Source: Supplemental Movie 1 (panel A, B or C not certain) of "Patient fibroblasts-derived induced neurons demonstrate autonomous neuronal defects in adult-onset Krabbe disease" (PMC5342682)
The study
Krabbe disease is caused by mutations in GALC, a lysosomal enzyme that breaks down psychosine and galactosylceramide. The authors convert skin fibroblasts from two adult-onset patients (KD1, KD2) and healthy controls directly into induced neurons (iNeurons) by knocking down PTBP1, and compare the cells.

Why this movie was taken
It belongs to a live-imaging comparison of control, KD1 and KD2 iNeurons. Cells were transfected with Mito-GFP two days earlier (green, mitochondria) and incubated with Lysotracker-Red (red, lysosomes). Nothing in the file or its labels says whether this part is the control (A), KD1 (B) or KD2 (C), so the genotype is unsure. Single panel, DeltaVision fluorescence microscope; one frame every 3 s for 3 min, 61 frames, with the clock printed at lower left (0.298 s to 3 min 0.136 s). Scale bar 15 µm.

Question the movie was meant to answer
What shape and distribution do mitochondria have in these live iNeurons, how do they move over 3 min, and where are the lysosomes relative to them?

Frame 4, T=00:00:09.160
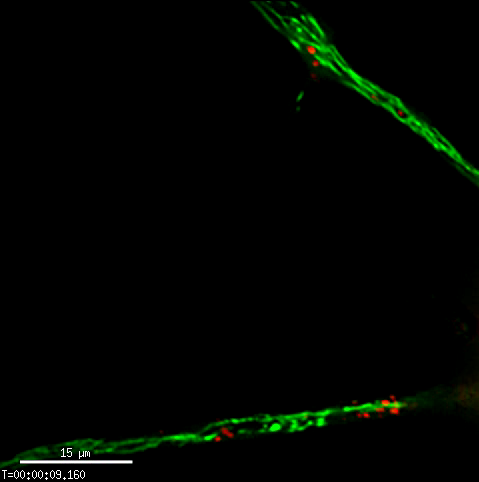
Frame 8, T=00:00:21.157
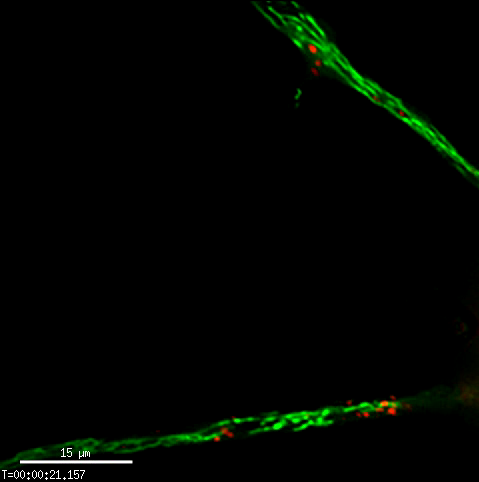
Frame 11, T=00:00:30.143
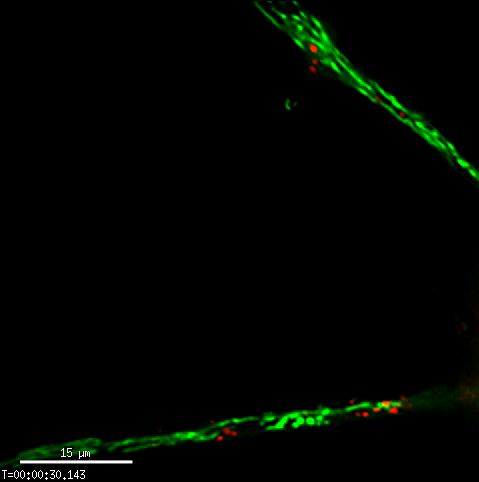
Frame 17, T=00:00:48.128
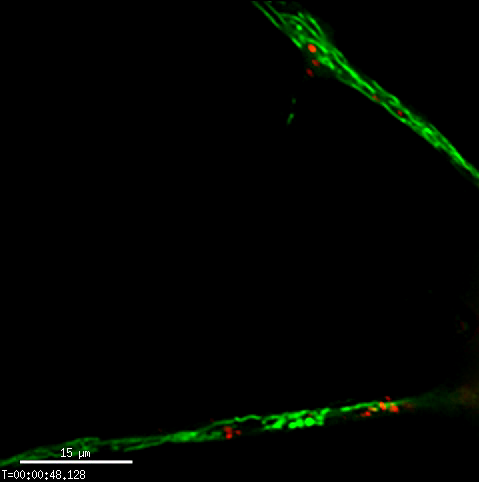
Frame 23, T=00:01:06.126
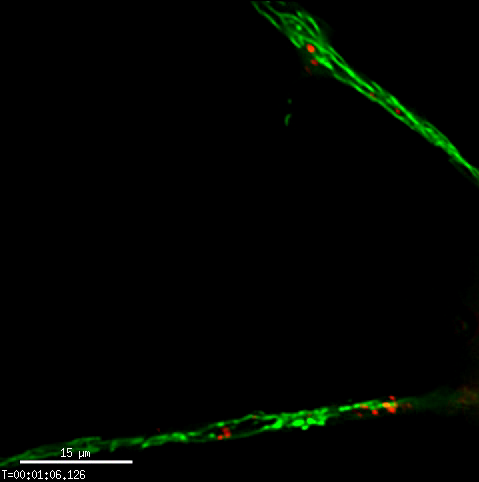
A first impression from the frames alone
Mitochondria tens of micrometres apart bead, round or curl together within about 10 s, then recover unequally. Seen: at 24-30 s the far shaft changes from smooth tubules to bright beads with gaps, the lower process gains a row of round bodies and the isolated mitochondrion curls. The shaft is largely smooth again by 36-48 s, while rounding in the lower process lasts longer. Established knowledge: calcium entry or tension can cause rapid reversible pearling in other cells. Inference: a shared signal, mechanical disturbance or light stress would explain the synchrony, and unequal recovery would reveal a locally more vulnerable mitochondrial group. A focus step is a serious alternative, although shaft lysosomes keep their brightness.

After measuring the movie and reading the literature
Mitochondria in two neurites change shape together once
In one recording of a neuron made from Krabbe patient skin cells, mitochondria in two neurites about 30 micrometres apart changed shape abruptly in the same two frames (24–27 s); it happened once, in one field, the cause was not measured, and a brief focus shift or tug on the cell is not excluded.

First, what is missing: no z-stack, no calcium, potential or redox sensor, no positive control for the focus test, and no call left. There is one event, in one field.

At frames 8-10 (21-27 s) mitochondria in two neurites change abruptly. Tubules in the near and middle part of the upper shaft become uneven and beaded, and in the lower neurite a thin tubule withdraws while round bodies line up. The two largest steps of the film coincide in both neurites, about 30 um apart, and appear in the separately encoded green movie. Taken by region, the event is the largest step in 6 of 8; the lower gap and lower left do not single it out.

Several measurements weaken the first reading. Far-shaft beading, its main example, is matched later in the film. The neck does not recover, though the far shaft largely does. The lower cluster was already rounded at frames 1-4 and brightens gradually from frame 5 to 18, so its slow recovery does not show special vulnerability. The isolated mitochondrion jumps and fades at other times. 

Focus or movement remains a serious rival. Filtering or shifting frame 8 leaves a mismatch with frame 10 larger than any later two-frame change in 5 of 8 regions, but not in the other 3, and the top is mostly a shift; flow shows it moving about 1 px. Isolated lysosomes stay steady at onset, yet some crowded lower-right ones dim near frame 9 and the lower red channel changes at frames 9-11. I put a real shape change at about 65%.

If real, a shared trigger is inferred. Fig. 6A, labelled KD2, shows this field with a soma just to the right; both neurites may belong to it, but were not traced. Calcium or mechanical pearling is known, light-induced pearling is known in fibroblasts under different conditions, and axonal mitochondria contract in local clusters. Nothing here separates these causes.

The paper presents the rounded cluster as a disease sign and, in the parts read, does not mention this event. One other mitochondrial field, probably control, has no comparable event, but the KD1 green movie was not opened, so nothing can be said about genotype. The use is a caution: the round cluster arrowed in Fig. 6A changes shape over three minutes, so a still image alone does not show a fixed state.

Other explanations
1. Focus step, z-twitch or slight cell movement producing the appearance (about 30%). For: same frames in both neurites, sharper edges, 1 px top displacement, lower-right lysosome dips, red-channel change at frames 9-11, the 3 of 8 regions not exceeding ordinary change. Against: isolated lysosomes stable at onset, 5 of 8 regions unexplained, tubule withdrawal seen directly, lower group does not return. Two-dimensional filters cannot imitate a z-shift through a thick neurite. 
2. Light stress as the cause. For: PMC11853634 (opened) reports reversible pearls in human fibroblasts about 20 s into widefield exposure; onset here about 24 s and these neurons come from fibroblasts. Against: there it needed reduced fission and red mitochondrial dyes, not MitoTracker Green, and reversed when light stopped; here rounding was present at frame 1 and part of the shaft recovered under imaging. 
3. Mechanical trigger. For: the top displacement; mechanical pearling is known. Against: no net lysosome shift in the lower neurite. 
4. Chance overlap of ordinary remodelling (about 5%). For: one event chosen after looking; lower step size resembles control variation. Against: both largest steps coincide. 
5. Codec or splice artefact: disfavoured by s009.

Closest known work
Nearest opened: PMC13627768 (passages), 2026 review of mitochondrial pearling: rapid, reversible beading, described as frequent in physiological conditions, within seconds of calcium influx, or after mechanical triggers. Same: fast, partly reversible beading. It proposes event-resolved measurement in patient neurons as still needed. The primary Landoni and Sturm papers were not opened. 
PMC11853634 (opened, passages): reversible light-induced pearls in fission-deficient human fibroblasts. Differs: red dye and fission loss required, not neurons. 
PMC4802380 (opened, passages): spontaneous contractions with redox/pH signals in mouse axons, in local clusters. Differs: local, with sensors. 
PMC6872662 (abstract only): synchronous mitochondrial calcium transients over soma and dendrites; no shape change in the abstract. 
PMC6798875 (abstract only): calcium-induced mitochondrial shape transition through Miro1. 
Left as new: only one example, without sensors, of coincident change in two neurites of a Krabbe-patient induced neuron.

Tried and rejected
Region boxes for the lower process missed it, and the first shaft line was off axis; redone in checks. Far-shaft roughness did not show an exceptional event. Shaft width did not change clearly. Object count, eccentricity and solidity of the lower group were uninformative because bodies touch and saturate. Optical flow showed a top displacement but no common pull direction. Soma haze changed slightly (green 7.5 to 8.4 at frames 7-10) but was higher later, at 10.0, so it does not discriminate. The isolated mitochondrion was dropped as a witness. No direction of travel could be resolved at 3 s sampling.

